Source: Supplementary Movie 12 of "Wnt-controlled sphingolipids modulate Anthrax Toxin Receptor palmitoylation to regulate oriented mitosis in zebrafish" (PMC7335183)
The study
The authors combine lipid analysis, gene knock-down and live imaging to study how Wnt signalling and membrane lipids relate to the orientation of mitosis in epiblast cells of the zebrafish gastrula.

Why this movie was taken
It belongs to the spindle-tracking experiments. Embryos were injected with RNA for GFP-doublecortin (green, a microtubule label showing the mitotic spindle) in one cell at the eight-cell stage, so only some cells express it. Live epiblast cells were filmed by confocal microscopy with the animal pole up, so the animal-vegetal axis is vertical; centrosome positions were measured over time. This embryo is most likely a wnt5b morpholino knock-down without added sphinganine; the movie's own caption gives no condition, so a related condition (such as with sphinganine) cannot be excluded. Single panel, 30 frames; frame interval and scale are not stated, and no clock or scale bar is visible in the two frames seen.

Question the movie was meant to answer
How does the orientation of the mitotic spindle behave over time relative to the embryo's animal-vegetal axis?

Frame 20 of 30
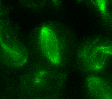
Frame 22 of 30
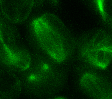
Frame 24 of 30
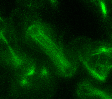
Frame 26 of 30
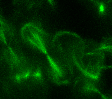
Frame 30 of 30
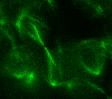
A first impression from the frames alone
All four visible divisions finish tilted to the same side of the assumed animal-vegetal axis. Seen: the tracked cell's bridge is about 30° off, the animal-side neighbour's strand is similar, the vegetal neighbour's is nearer 55°, and the bright bundle of the edge cell leans the same way less strongly. The tracked cell's centrosomes also began on this side. Random orientation would often give mixed signs, though four cells cannot exclude chance. Inference: these cells may share a local axis from tissue tension, cell elongation or residual polarity that differs from the image vertical. A mounting error in the animal-vegetal axis could do the same. Either would change the reading of 'fails to hold the axis'.

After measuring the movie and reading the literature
Four neighbouring divisions end leaning the same way
In one zebrafish embryo four of four nearby dividing cells end up leaning the same way, but one of them leaned the opposite way until it swung round while splitting, and four matching signs could easily be chance or a slightly different local body axis.

The test that would settle this claim cannot be run: the movie is a small crop with no marker of the dorsal side or margin, so the local body axis is unknown.

Zebrafish epiblast cells normally divide along the animal-vegetal axis, and lowering Wnt5b is reported to randomise them. The first reader saw that the late divisions here all lean one way. That holds for 4 of 4 cells at frames 19-30, or 3 of 3 without a clipped one. Four random axes share a sign one time in eight, and their clustering is not significant (p = 0.06, or 0.13 for three).

The lean was not there throughout. The left neighbour leaned about 34 degrees the other way at frames 16-17, passed through -11 at frame 18 and reached about +43 at frame 20, as it was cleaving. Two methods agree. The tracked cell turned about 30 degrees in the same sense in anaphase, slightly later. The image did not rotate as a whole, since between frames 17 and 18 these spindles turned in opposite senses. The left cell was moving down past the tracked cell at the time, but whether movement turned the cell or the reverse is untested, and out-of-plane tilting is not excluded. Neither of the two other single-cell movies I measured shows such a swing between metaphase and bridge, so it is not a general feature of these films.

The authors' arrows allow a wider test. In Movie 3, a Wnt5b knock-down, axes split 12 to 6, with no significant mean and no neighbour alignment. Movie 11 splits 7 to 6 with no neighbour sharing. Movie 8, probably a control, is well aligned (mean -1 degree), but neighbouring groups share the sign of small tilts more than shuffling predicts (p = 0.006), while two related measures are only borderline. This keeps alive the rival that the local axis departs from image vertical. It is one embryo with hand-read arrows.

The paper plots signed angles for one cell per embryo in Supplementary Figs 2 and 6 and pooled divisions in Figs 2 and 4, taking image y as the axis. I found no neighbour analysis. Cell rotation during cytokinesis is known in worm and mouse embryos, and tissue curl in zebrafish gastrulae.

The shared lean is real in the pixels and most likely chance, with a local axis difference second. What remains new is small: one neighbour comparison and one late swing in one embryo.

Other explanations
(a) Local animal-vegetal axis differs from image vertical (fanning meridians or mounting error), about 25%. For: in Movie 8, overall aligned (mean -1, R = 0.70, n = 31), groups of four share sign more than shuffled (0.39 vs 0.10, p = 0.006; three movies tested); Methods take one y axis per embryo. Against: its 3-neighbour cosine and left-right trend are only borderline (p = 0.057, 0.055); local sharing is absent in Movie 11 (0.00 vs 0.07) and not significant in Movie 3; a fixed axis does not explain the left cell's earlier side or a 60 deg bridge. (b) Shared tissue strain or rotation turning cells late, about 15%. For: left and tracked cells both turn counter-clockwise in anaphase (2 of 2 readable, frames 17-20 and 19-24). Against: no such swing in Movie 13 (-29 to -22 in metaphase, -23 to -13 as bridge) or Movie 14 (+79 to +85); the lower-right cell's sense is unreadable; the line from left to lower-right cell turned only 15 deg. (c) Residual polarity, about 5%: untested. (d) Out-of-plane tilt or change of section mimicking the left cell's swing: not excluded, since only one plane is available.

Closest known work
Nearest opened: PMC7335183, the source: same movie and signed angles; differs in following one cell per embryo and pooling divisions. PMC8481280 (opened, passages): symmetric curl and axial strain in zebrafish gastrulae; nothing linking it to division axes in the passages read. PMC11194556 (opened, passages): the cytokinetic ring rotates whole C. elegans and mouse cells during furrowing; same stage and type of turn, but cells confined in a shell. PMC3332010 (opened, passages): Xenopus gastrula spindles rotate in plane and stop at anaphase in variable directions; here one cell swings after anaphase onset. PMC6959978 (abstract only): telophase correction in mouse epidermis, out of plane. PMC6381790 and PMC11165716 (abstracts only): stress and shape orient divisions. Left as new: only the neighbour comparison in this one embryo and one late swing.

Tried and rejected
Whole-image rotation: rejected, two spindles turn oppositely between frames 17 and 18. Drift: 4 px or less. Late swing as a general feature: not seen in Movies 13 and 14; some anaphase frames there (Movie 13 frames 25-26, Movie 14 frames 50-56) gave no usable axis, so the comparison is metaphase against bridge. Shared lean as an embryo-wide rule: no significant mean in Movies 3, 8, 11. Positive control: the neighbour-sign test does detect sharing in Movie 8. Arrow extraction worked for 17 of 18 arrows in Movie 3 (one added by eye) and failed in Movie 8, so arrows of Movies 8 and 11 were read by hand. Movie 8 as control is inferred from movie order. Arrows accumulate over time, so those neighbours did not divide together.

